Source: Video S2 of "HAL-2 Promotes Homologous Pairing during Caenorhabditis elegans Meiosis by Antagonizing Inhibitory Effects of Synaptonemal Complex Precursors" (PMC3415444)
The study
The authors examine hal-2 mutant worms to learn what HAL-2 does in early meiotic prophase, when chromosomes find and pair with their homologs. Chromosome sites called pairing centers can be linked through nuclear envelope proteins, including ZYG-12, to microtubules in the cytoplasm, which move the chromosomes.

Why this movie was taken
It is the hal-2 mutant member of a live-imaging set that also includes wild type and a hal-2; syp-2 double mutant. A single panel shows germline nuclei in a freshly dissected hal-2 adult; the caption does not state the exact gonad region. Pink is ZYG-12::GFP (an outer nuclear envelope protein); blue is DNA (Hoechst 33342). Each frame is a maximum projection of 3 optical sections 1.95 µm apart, taken every 15 s for about 5 min (21 frames). Scale bar 4 µm. No clock is printed.

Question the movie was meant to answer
How is ZYG-12::GFP distributed around the nuclei of hal-2 mutants, and does that distribution change over time?

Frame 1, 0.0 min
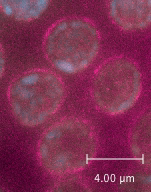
These are germline nuclei sharing one cytoplasm in the hal-2 gonad, each wrapped in an envelope marked by the outer-membrane KASH protein ZYG-12::GFP. From other work, ZYG-12 binds the inner-membrane protein SUN-1 across the envelope and recruits dynein outside, coupling chromosomes to microtubules. In wild-type early prophase, pairing centers attach to this bridge, ZYG-12 and SUN-1 gather into bright patches at the attachment sites, and those patches travel along the envelope as homologs search for one another. The movie asks whether ZYG-12 gathers and moves this way without HAL-2.

At the start, ZYG-12 lines most of each envelope as a thin, nearly continuous rim. Some arcs are stronger, and the right-hand nucleus has a small bright spot, but no nucleus carries the large, dominant patches expected of wild-type early prophase. Hoechst-stained chromatin lies mostly near the envelope, with a compact mass in several nuclei and a DNA-poor interior that is probably largely nucleolus. The densest mass, in the upper nucleus, has no obvious ZYG-12 enrichment over it. This would fit few strong pairing-center attachments, but nuclei outside the pairing stage could look similar, and three sections may miss patches on the caps. One frame cannot reveal movement.

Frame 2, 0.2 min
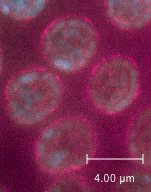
The envelopes keep ZYG-12 spread as a rim over these 15 seconds, with no large patch forming or visibly travelling. The upper nucleus keeps its stronger arc on the same flank, and its dense chromatin mass stays against the opposite side, still without ZYG-12 enrichment. The small spot on the right-hand nucleus now blends into a short bright arc at about the same site, while a faint spot stands out on the left-hand nucleus. Both changes are close to the noise, so they are weak evidence for movement.

All the nuclei shift together by about 0.2 µm, so the gonad is drifting rather than individual nuclei being pulled. More chromatin shows inside the upper and lower nuclei, probably because focus changed slightly. In wild-type early prophase, patches can move appreciably within seconds, so this stability fits weak pairing-center coupling to the cytoskeleton, though one interval cannot establish it.

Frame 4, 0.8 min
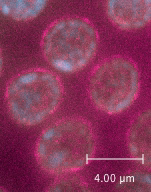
The envelopes still hold ZYG-12 as a broad rim over these 30 seconds, and the small enrichments they carry stay in place. The faint spot on the left-hand nucleus's flank facing its neighbours recurs at the same site, less distinct by 0.8 min, so it was probably a real local accumulation rather than the noise I suggested earlier. A second short bright stretch, lower on that envelope, becomes clearer without travelling. The lower nucleus keeps its strong arc.

The chromatin is equally steady: the compact masses in the upper, left-hand and lower nuclei keep their positions against or near the envelope, so neither whole-nucleus rotation nor large chromosome sweeps are apparent. The lower nucleus's larger mass looks less distinct, probably from a focus change.

Stationary, weak enrichments suggest that little force-bearing ZYG-12 is being gathered and moved by dynein here. They could be uneven membrane or small, poorly driven attachments; without a pairing-center marker, the movie cannot distinguish these.

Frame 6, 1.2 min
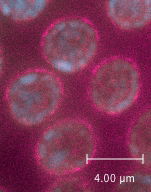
The envelopes keep ZYG-12 dispersed around their rims, with no patch travelling, merging or splitting over these 30 seconds. On the right-hand nucleus, the stretch facing the upper nucleus looks slightly crisper but stays put. On the left-hand nucleus, the enrichment facing its neighbours varies between a spot and a short arc at one site, and the lower nucleus keeps its strong arc. These changes are near the flicker between frames, so they do not show ZYG-12 being recruited. The compact chromatin masses also hold their positions.

Enrichments that recur at the same sites argue against patches moving quickly between 15-second samples. Probably few pairing centers are coupled strongly enough to gather ZYG-12 and be pulled by dynein. Lost motility after dissection could also stop movement, but would not by itself explain the lack of large patches; nuclei outside the pairing stage could explain both, so the matched wild-type movie matters here.

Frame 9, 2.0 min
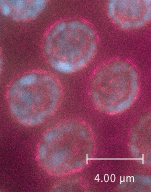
The envelopes keep ZYG-12 spread around their rims for another 45 seconds, and no large patch gathers or travels. The left-hand nucleus keeps a weak outer-flank arc, and the lower nucleus keeps its underside arc. A small bright spot stands out on the lower nucleus's upper flank at 2.0 min; a weak excess had already flickered at that site in the first minute, so it is more likely a standing unevenness than fresh ZYG-12 recruitment. The right-hand nucleus's stretch facing the upper nucleus has weakened by about a fifth to a third, without a bright spot leaving it.

The chromatin rim looks clearer in several nuclei at once, but Hoechst haze in the cytoplasm rises with it at 2.0 min. Above that haze the chromatin has gained less than a tenth since 1.2 min, which fits continued dye uptake rather than synchronous condensation. The ZYG-12 rims look fainter partly because of this paler background, and their signal above the surroundings stays within the range of the first minute, so bleaching is not established. The compact masses in the upper and left-hand nuclei hold their places against the envelope, so the chromosomes are not being swept around.

By two minutes, slow patch travel also looks unlikely on the envelope in view. That strengthens the case for little productive pairing-center–dynein coupling, though it still cannot separate a hal-2 defect from nuclear stage or lost motility.

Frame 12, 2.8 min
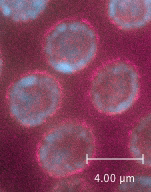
The envelopes keep ZYG-12 spread around their rims for another 45 seconds, again without gathering it into large patches or carrying an enrichment along the membrane. What changes is the strength of some broad arcs. The right-hand nucleus's stretch facing the upper nucleus, and the upper nucleus's arc on the corresponding side, are now roughly half as strong as in the first minute. No bright spot leaves either site, and the two arcs fade together, so a slight tilt or focus change is likelier than dynein pulling ZYG-12 away, although local dispersal is possible.

Other accumulations persist. The upper nucleus keeps its bright stretch opposite its dense chromatin, the right-hand nucleus keeps two on its outer flank and underside, and the spot on the lower nucleus's upper flank recurs at the same site through 2.8 min, so it is probably real and stationary.

The compact chromatin masses in the upper, left-hand and right-hand nuclei hold their positions. The lower nucleus's inner mass becomes more diffuse, and with its peripheral chromatin and ZYG-12 arcs in place, a small focus change is likelier than chromosome movement.

Small ZYG-12 accumulations can therefore persist here without visible travel. They may be minor attachments under little net dynein force, or simply uneven membrane.

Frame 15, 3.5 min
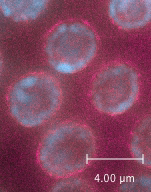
The envelopes keep ZYG-12 as a dispersed rim for another 45 seconds, with no large patch gathering or travelling. The left-hand nucleus holds its outer-flank spot, and the upper nucleus keeps the bright stretch on its side away from the dense chromatin. The lower nucleus's upper-flank spot stays in place through 3.2 min, then blends into a softer rim by 3.5 min. Its underside arc weakens too, so this is not evidence that ZYG-12 has dispersed from one site.

In the left-hand nucleus, a second chromatin mass becomes clearer beneath the compact one, which does not move. The nucleus below the lower one also sharpens, so a small focus change probably brought this deeper chromatin into view. A slow internal rearrangement is possible, but the ZYG-12 rim shows no matching movement that would suggest dynein pulling chromosomes along the envelope.

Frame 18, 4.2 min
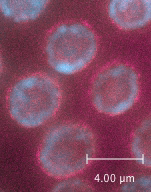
The envelopes keep ZYG-12 dispersed for another 45 seconds, and no accumulation travels along the membrane. In the upper nucleus, the short bright stretch opposite the dense chromatin sharpens into a spot by 4.2 min without sliding. The left-hand nucleus's outer-flank spot softens into a short arc at the same site, while its rim facing the right-hand nucleus becomes modestly stronger as a broad band. The lower nucleus's upper-flank accumulation shows again at 3.8 min before fading. These changes in clarity look like noise or focus, not cycles of ZYG-12 recruitment and release.

The compact masses of the upper, left-hand and right-hand nuclei hold their positions, whereas the lower nucleus's chromatin now looks like a continuous peripheral layer rather than separate clumps. The left-hand nucleus's second mass fades again without moving toward another site, which makes the slow rearrangement I considered earlier less likely than a focus change.

Over four minutes, even a slow, sustained dynein pull should have carried an attached site visibly along the rim, yet the upper nucleus's spot and the right-hand nucleus's two stable stretches have stayed within about 0.2 µm. Either few attachments bear force here, or opposing forces balance; the movie cannot tell these apart.

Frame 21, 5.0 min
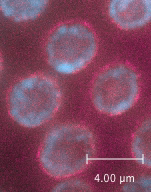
The envelopes end the movie much as they began it, with ZYG-12 spread around their rims and no large patch gathered or carried along the membrane. The upper nucleus's bright stretch opposite its dense chromatin varies between a spot and a short arc, but stays in place through 5.0 min. On the left-hand nucleus, a bright stretch strengthens low on the flank facing its neighbours; it lies about half a micrometre from the one seen there early on, so it need not be the same accumulation. The compact chromatin masses of the upper, left-hand and right-hand nuclei hold their positions too, while the lower nucleus's chromatin remains diffuse.

Small accumulations that last for minutes without travelling fit weak or absent pairing-center coupling to dynein in hal-2 mutants. The matched wild-type movie, also from dissected worms sampled every 15 seconds, shows bright patches that shift between frames, so dissection itself does not abolish motility. In the hal-2; syp-2 movie, patches form and some relocate, so hal-2 nuclei can build this machinery when SYP-2, a synaptonemal complex protein, is absent. The stage of the nuclei here remains unstated, so stage still has to be matched.

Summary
In wild-type early prophase, chromosome pairing centers attach through SUN-1 to ZYG-12 in the outer nuclear envelope. ZYG-12 recruits dynein, so ZYG-12 gathers into patches that move while homologs search for one another. The hal-2 nuclei here never visibly enter that state. From 0.0 to 5.0 min, ZYG-12 stays spread around each envelope as a thin, uneven rim. Small spots and short arcs recur at fixed sites, most clearly opposite the upper nucleus's dense chromatin and at two sites on the right-hand nucleus. These moved by no more than about 0.2 µm in 5 min, whereas most SUN-1 aggregates in wild type move at 40–160 nm/s (PMC2991264).

The dense chromatin of the upper, left-hand and right-hand nuclei also stays in place, and chromatin lines the envelope more evenly than in the wild-type movie. The lower nucleus's masses become diffuse from about 2.8 min; a focus change is likely, but slow rearrangement is possible. Peripheral chromatin brightens by roughly half, mostly within 2.5 min, probably through dye uptake, while the ZYG-12 rims show no consistent loss. Small shared shifts reflect gonad drift. The simplest reading is that few pairing centers are productively coupled to dynein.

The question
In these hal-2 nuclei, ZYG-12::GFP is broadly dispersed around the envelope, with weak local enrichments rather than large patches, and no enrichment visibly travels in 5 min. The 0.0, 0.8, 2.0, 3.5 and 5.0 min frames all show it; the upper nucleus's recurring bright stretch is the best evidence for stationary accumulation. The distribution is not perfectly constant: arcs on facing or corresponding sides of the upper and right-hand nuclei fade by about 2.8 min, the lower nucleus's underside arc softens after 3.2 min, and part of the left-hand rim strengthens late. Three nuclear outlines shrink by 5–10% in area meanwhile, so a focus or tilt change could explain much of this.

The movie answers the descriptive question clearly for the envelope in view. The controls make lost motility after dissection a poor explanation: wild-type nuclei carry bright patches whose pattern changes strongly within 15 s, and patches also form in hal-2; syp-2 nuclei, some of them relocating. This suggests that the patch-forming machinery survives loss of HAL-2 and that SYP-2 is needed for the defect; the mechanism is not shown here. Three sections still miss some envelope, and the stage of these nuclei is not stated.

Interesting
1. The upper nucleus's densest chromatin lies against the envelope for 5 min where ZYG-12 is weaker than the rim average, and the left-hand and right-hand compact masses have no clear enrichment over them either. Proximity to the envelope may not mean pairing-center attachment; a mass could be a compact chromosome, perhaps the X. I am confident of the mismatch, not the identity. Staining for HIM-8 (X pairing center), the ZIM proteins and SUN-1 would test this.

2. Weak ZYG-12 accumulations persist at fixed sites. They could be residual attachments, opposed forces or uneven membrane. I am confident they recur, but unsure of their cause. Faster full-volume imaging with a pairing-center marker, plus dynein depletion and a general membrane marker, would separate these.

3. ZYG-12::GFP channel signal fills the shared cytoplasm unevenly. It could be an endoplasmic reticulum pool available to the envelope, or haze and autofluorescence. I have low confidence in a true pool. Untagged controls, an ER marker and photobleaching of the rim would show whether ZYG-12 exchanges with it.

